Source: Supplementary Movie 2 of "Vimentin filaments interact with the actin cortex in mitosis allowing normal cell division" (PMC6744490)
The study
The authors express full-length vimentin, or versions with the tail domain shortened or removed, in cultured human cells, and examine how the filaments are arranged and how the cells behave during mitosis.

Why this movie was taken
It is one of two example movies of the full-length (wild-type) vimentin condition, the reference for the tailless protein. The cells are SW13/cl.2 human adrenal carcinoma cells, which lack their own vimentin. They were transfected with a plasmid giving untagged wild-type vimentin and, as a separate product, a red fluorescent protein (not displayed here), plus a tracer amount of GFP-vimentin wild type. Green is GFP-vimentin; grey is the transmitted-light (DIC) image. Single panel, live cells at 37 °C, one image every 15 min; the printed clock (hours:minutes:seconds) runs from 0 to 3 h. No scale bar is shown.

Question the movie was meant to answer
In cells expressing full-length vimentin, how is vimentin distributed over time as a cell goes through mitosis, and how does the mitosis proceed and end?

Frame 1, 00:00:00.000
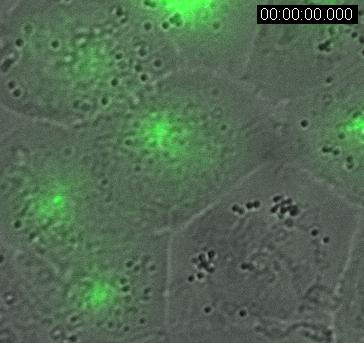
These adrenal carcinoma cells make no vimentin of their own, so any vimentin network here has been built from the introduced full-length protein, with the tracer GFP-vimentin reporting where it lies. Vimentin dimers pair through their rod domains and assemble into filaments that, in other cells, form a cage around the nucleus and reach outward along microtubules. At mitotic entry, kinases including Cdk1 phosphorylate mainly the head domain and loosen or reorganise the network. In several cell types, filaments then gather beneath the actin cortex of the rounded cell, and the tail domain is thought to contribute to that link. This movie gives the full-length reference for that behaviour and for whether division completes.

The cells now look like interphase cells: they are flat, broadly spread and joined along thin borders, with no rounded cell or metaphase plate evident. Vimentin in the central cell and several neighbours is concentrated in one patch, probably beside the nucleus near the centrosome, and fades into a weak haze toward the edge with no cortical rim. Individual filaments are not resolved. Expression varies widely, and the large cell beside the central one shows almost no GFP, so is probably untransfected. The dark granules are probably lipid droplets, although no lipid marker confirms this and SW13 cells are reported to lack steroid-producing capacity (PMC8582505), so steroid storage is an unlikely reason for them.

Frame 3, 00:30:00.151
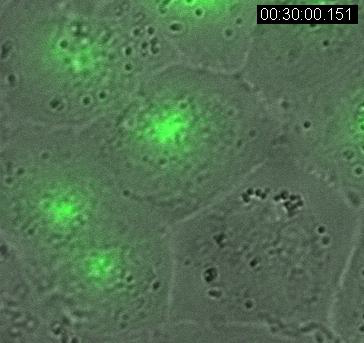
The central cell is gathering brighter vimentin near its middle. The patch's peak signal rose by about a sixth in the first 15 minutes as it became rounder and slightly tighter. The brightness then held, but by 00:30 the mass had lengthened back to about its starting area, so the compaction was not sustained. The peripheral haze remains weak, with no cortical rim. Motor-driven transport of filaments toward the centrosome could produce this. A focus shift may contribute, because the upper-left cell's vimentin brightened too, by about 40%, although other neighbours changed less. The central cell's margin now reads as a more continuous, rounded outline, perhaps the first sign of retraction, but the cell is still spread, with no metaphase plate, so mitotic entry is not established.

In the lower-left pair, the gap between the two vimentin masses has shrunk by about a third, nearly all of it in the second 15 minutes and mainly because the lower one shifted toward its partner. No clear border separates them, so they could belong to adjacent cells or to one cell with two perinuclear networks. The dark granules have also regrouped, even in the GFP-poor neighbour, suggesting that intracellular transport remains active.

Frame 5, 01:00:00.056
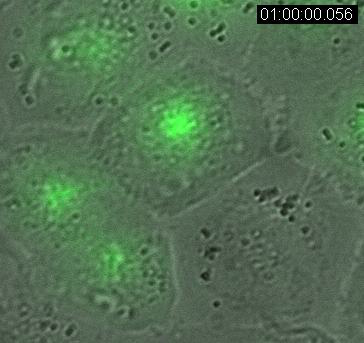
The central cell keeps its vimentin gathered in one compact mass, now rounder and surrounded by a more even halo of weaker GFP and small granules. That symmetry fits filaments and organelles collecting around the cell centre, probably by microtubule-based transport, and could precede mitosis. The cell has not rounded up, though: its straight border with the GFP-poor neighbour is still in place, and neither a metaphase plate nor a cortical vimentin rim is evident. The rounded outline I suggested might be early retraction has not persisted as a clear margin, so that reading is weaker.

In the lower-left pair, both vimentin masses have become dimmer and more diffuse, and about half of the gap they had closed has reopened. The lower mass has not gone back to where it started, so its approach is only partly undone. The upper-left cell's vimentin has also dimmed and spread. All three lost roughly a quarter of their peak signal while the central mass kept its own, which argues against uniform bleaching. The neighbours may be loosening these networks, or the masses may have left the focal plane.

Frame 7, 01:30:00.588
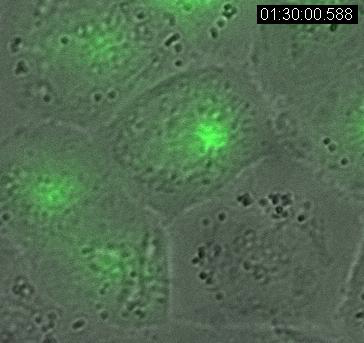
The central cell now appears to be drawing in its margin, which could be the first stage of mitotic rounding. An oval outline emerged by 01:15 and is clearer now, while the straight border with the GFP-poor neighbour has become bowed. This revives the retraction reading I had weakened, but ordinary remodelling of cell contacts could look the same. The cell is still fairly flat, with no metaphase plate, so mitotic entry remains unproven.

Its vimentin mass has moved steadily off-centre by about a fifth of the cell's length, toward the corner it shares with the GFP-poor cell, leaving weaker haze and granules spread behind it. The even halo I took as possible premitotic symmetry was therefore temporary. The network is probably following a displaced centrosome or nucleus, or being hauled by motors along microtubules. The mass was at its brightest at 01:15 and is smaller now, but its neighbours dimmed in the same 15 minutes, so a focus change may explain part of that loss. Vimentin still forms no cortical rim.

In the lower-left pair, the upper mass partly recovered its brightness at 01:15 while the lower one stayed diffuse, so bleaching alone cannot explain the earlier dimming; by 01:30 both are dim and soft-edged.

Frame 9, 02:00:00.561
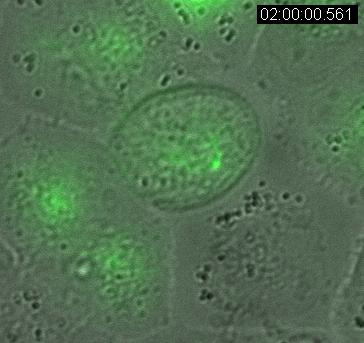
The central cell is now rounding up, which makes mitotic entry likely and supports the retraction reading at 01:30. A sharp oval outline had already formed by 01:45, still drawn to points where the cell met its neighbours. By 02:00 its length and width had hardly changed, but the edge was smoother, thicker and drawn away from the GFP-poor neighbour. Rounding in other cells comes from loss of adhesions, actomyosin tension in the cortex and rising internal pressure, which probably act here too.

At the same time, the cell is dismantling its compact vimentin mass. By 01:45 the mass had flattened into a short bar back near the cell middle; by 02:00 only a small bright remnant, again off to one side, was left within a grainy haze filling much of the cell. The GFP summed over the cell stayed within about 10% between these two frames, so the vimentin was probably spread out, not destroyed. Phosphorylation of the vimentin head by mitotic kinases probably loosens the filaments, although a thicker cell also collects more out-of-focus haze. Neighbours keep their perinuclear masses, so bleaching or a general focus shift cannot easily explain this loss. The vimentin has not formed a clear cortical rim, and no metaphase plate can be identified, so the exact stage is uncertain.

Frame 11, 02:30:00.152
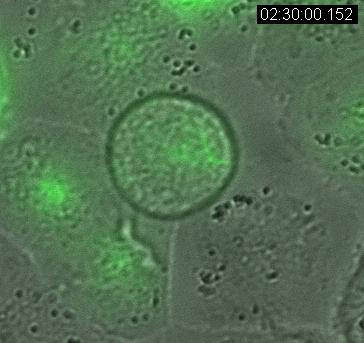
The central cell has now nearly completed mitotic rounding. Its open oval closed into a continuous outline by 02:15 and was almost circular by 02:30, mostly by shortening along its long axis. This fits an evenly tensed actomyosin cortex working against internal pressure, and strengthens the case for mitosis. No aligned chromosome plate can be made out, so prometaphase or metaphase is only a guess.

Vimentin has been loosened, but not wholly dissolved. The bright remnant had become a thin streak by 02:15, probably a surviving filament bundle, and by 02:30 it had given way to a dimmer patch of short threads and grains. That patch stays lopsided, on the side where the remnant lay, with one thread reaching close to the cortex. This could be an early cortical contact, but there is still no rim.

The lower-left neighbours keep their perinuclear masses, while a ruffle-like fold has formed between them and the rounded cell, perhaps as membrane adjusts to the vacated space.

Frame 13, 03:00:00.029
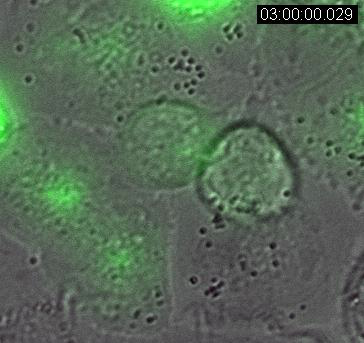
The central cell has divided, confirming that the rounding was mitotic. It stayed a single sphere until 02:45, so anaphase and most furrow ingression fell within the next 15 minutes, unseen. By 03:00 it had become two abutting lobes with similar footprints, the flatter one slightly smaller and perhaps partly overlapped, as expected when an actomyosin ring constricts between separating chromosome sets. Division came within about 75 minutes of the first sharp oval outline. Abscission is not shown, so a bridge may remain.

Just before division, vimentin threads formed a short arc on the side where the lopsided patch lay, running parallel to the nearby cortex but about a third of the cell radius inside it. Most of the arc is therefore not seated on the cortex, so the contact suggested at 02:30 remains limited to single threads at most, and there is no rim. The threads may instead be skirting the region occupied by the spindle. Vimentin is now brightest at the junction and in the adjoining part of the flatter daughter. The patch has kept nearly the same place relative to neighbouring cells, while the taller daughter has extended past it, so filaments may simply have lain where the furrow closed. In other cells, vimentin that cannot be phosphorylated in mitosis persists as a bridge between daughters and can block their separation (PMC3861614); whether the junction signal here is later severed is not shown. Summed GFP is about equal in the two lobes, so unequal inheritance is not established. Neither has visibly rebuilt a compact perinuclear mass.

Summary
Full-length vimentin was introduced into cells that lack it. In the spread central cell it stayed in one compact mass, probably held near the cell centre by filament interactions and microtubule-based transport. This mass brightened within 15 minutes without lasting compaction, was rounder at 01:00 and had moved off-centre by 01:30, as the margin began drawing in.

A sharp oval outline at 01:45 and clear rounding by 02:00 coincided with loss of the compact mass, which became a bar near the cell middle, then a small remnant and grainy haze. Summed GFP hardly changed between these frames, which fits redistribution. Mitotic kinases probably loosened the filaments by phosphorylating the vimentin head, while actomyosin tension and internal pressure rounded the cell; none of these was measured. By 02:30 the cell was almost circular and held a lopsided patch of threads and grains. At 02:45 the threads lay in a short arc on one side, about a third of the radius inside the edge. By 03:00 the cell had become two lobes with similar footprints, with vimentin brightest near their junction. Lower-left neighbours kept perinuclear masses, so this loss was not simply bleaching.

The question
The movie answers this partly. Vimentin is compact before mitosis (00:00 to 01:30), loosens during rounding (01:45 to 02:00), remains as a lopsided patch (02:30), forms a one-sided arc set in from the cortex (02:45) and is brightest at the junction after division (03:00). At most single threads came close to the cortex, and no cortical rim was seen. Mitosis ends in two lobes 60 to 75 minutes after rounding became clear, which indicates successful furrowing in this cell. Abscission, chromosome segregation and whether each daughter has a single nucleus are not shown. Anaphase fell between frames, there is no chromosome marker, and this is one cell in one focal plane. The companion full-length movie likewise shows compact vimentin dispersing as a cell rounds, then gathering at the junction of the new daughters. In the two tailless (1-411) movies a compact body stays visible in the rounded cell: in one it ends in a single daughter, and in the other the cell stays round for hours and fragments.

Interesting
1. Vimentin was central at 01:45, lopsided again from 02:00, and ended at the cleavage junction. From 02:30 to 03:00 the patch kept its place relative to neighbouring cells while the taller daughter extended past it, so the furrow may have closed around filaments already there. Cortical flow could also contribute. I am fairly sure of the position, but unsure of the cause. Faster three-dimensional imaging with actin and chromosome markers, plus myosin inhibition, could test this.

2. At 03:00 the bright patch lay mainly at and beside the junction in the flatter daughter, yet GFP summed over each lobe was about equal. The patch therefore shows uneven placement more than unequal inheritance. Confidence is low because the daughters differ in height and overlap slightly. Integrated GFP through the full depth of many sister pairs, followed into interphase, would test it.

3. Dark granules, probably lipid droplets, formed tight clusters in the GFP-poor neighbour at 00:00 but were more often scattered in the upper-left expressing cell. Vimentin might help space droplets, as it cages them in human adipocytes (PMC3938729). Confidence is very low, because expressing areas later showed clusters too. A lipid dye, with clustering scored against vimentin level, would test it.

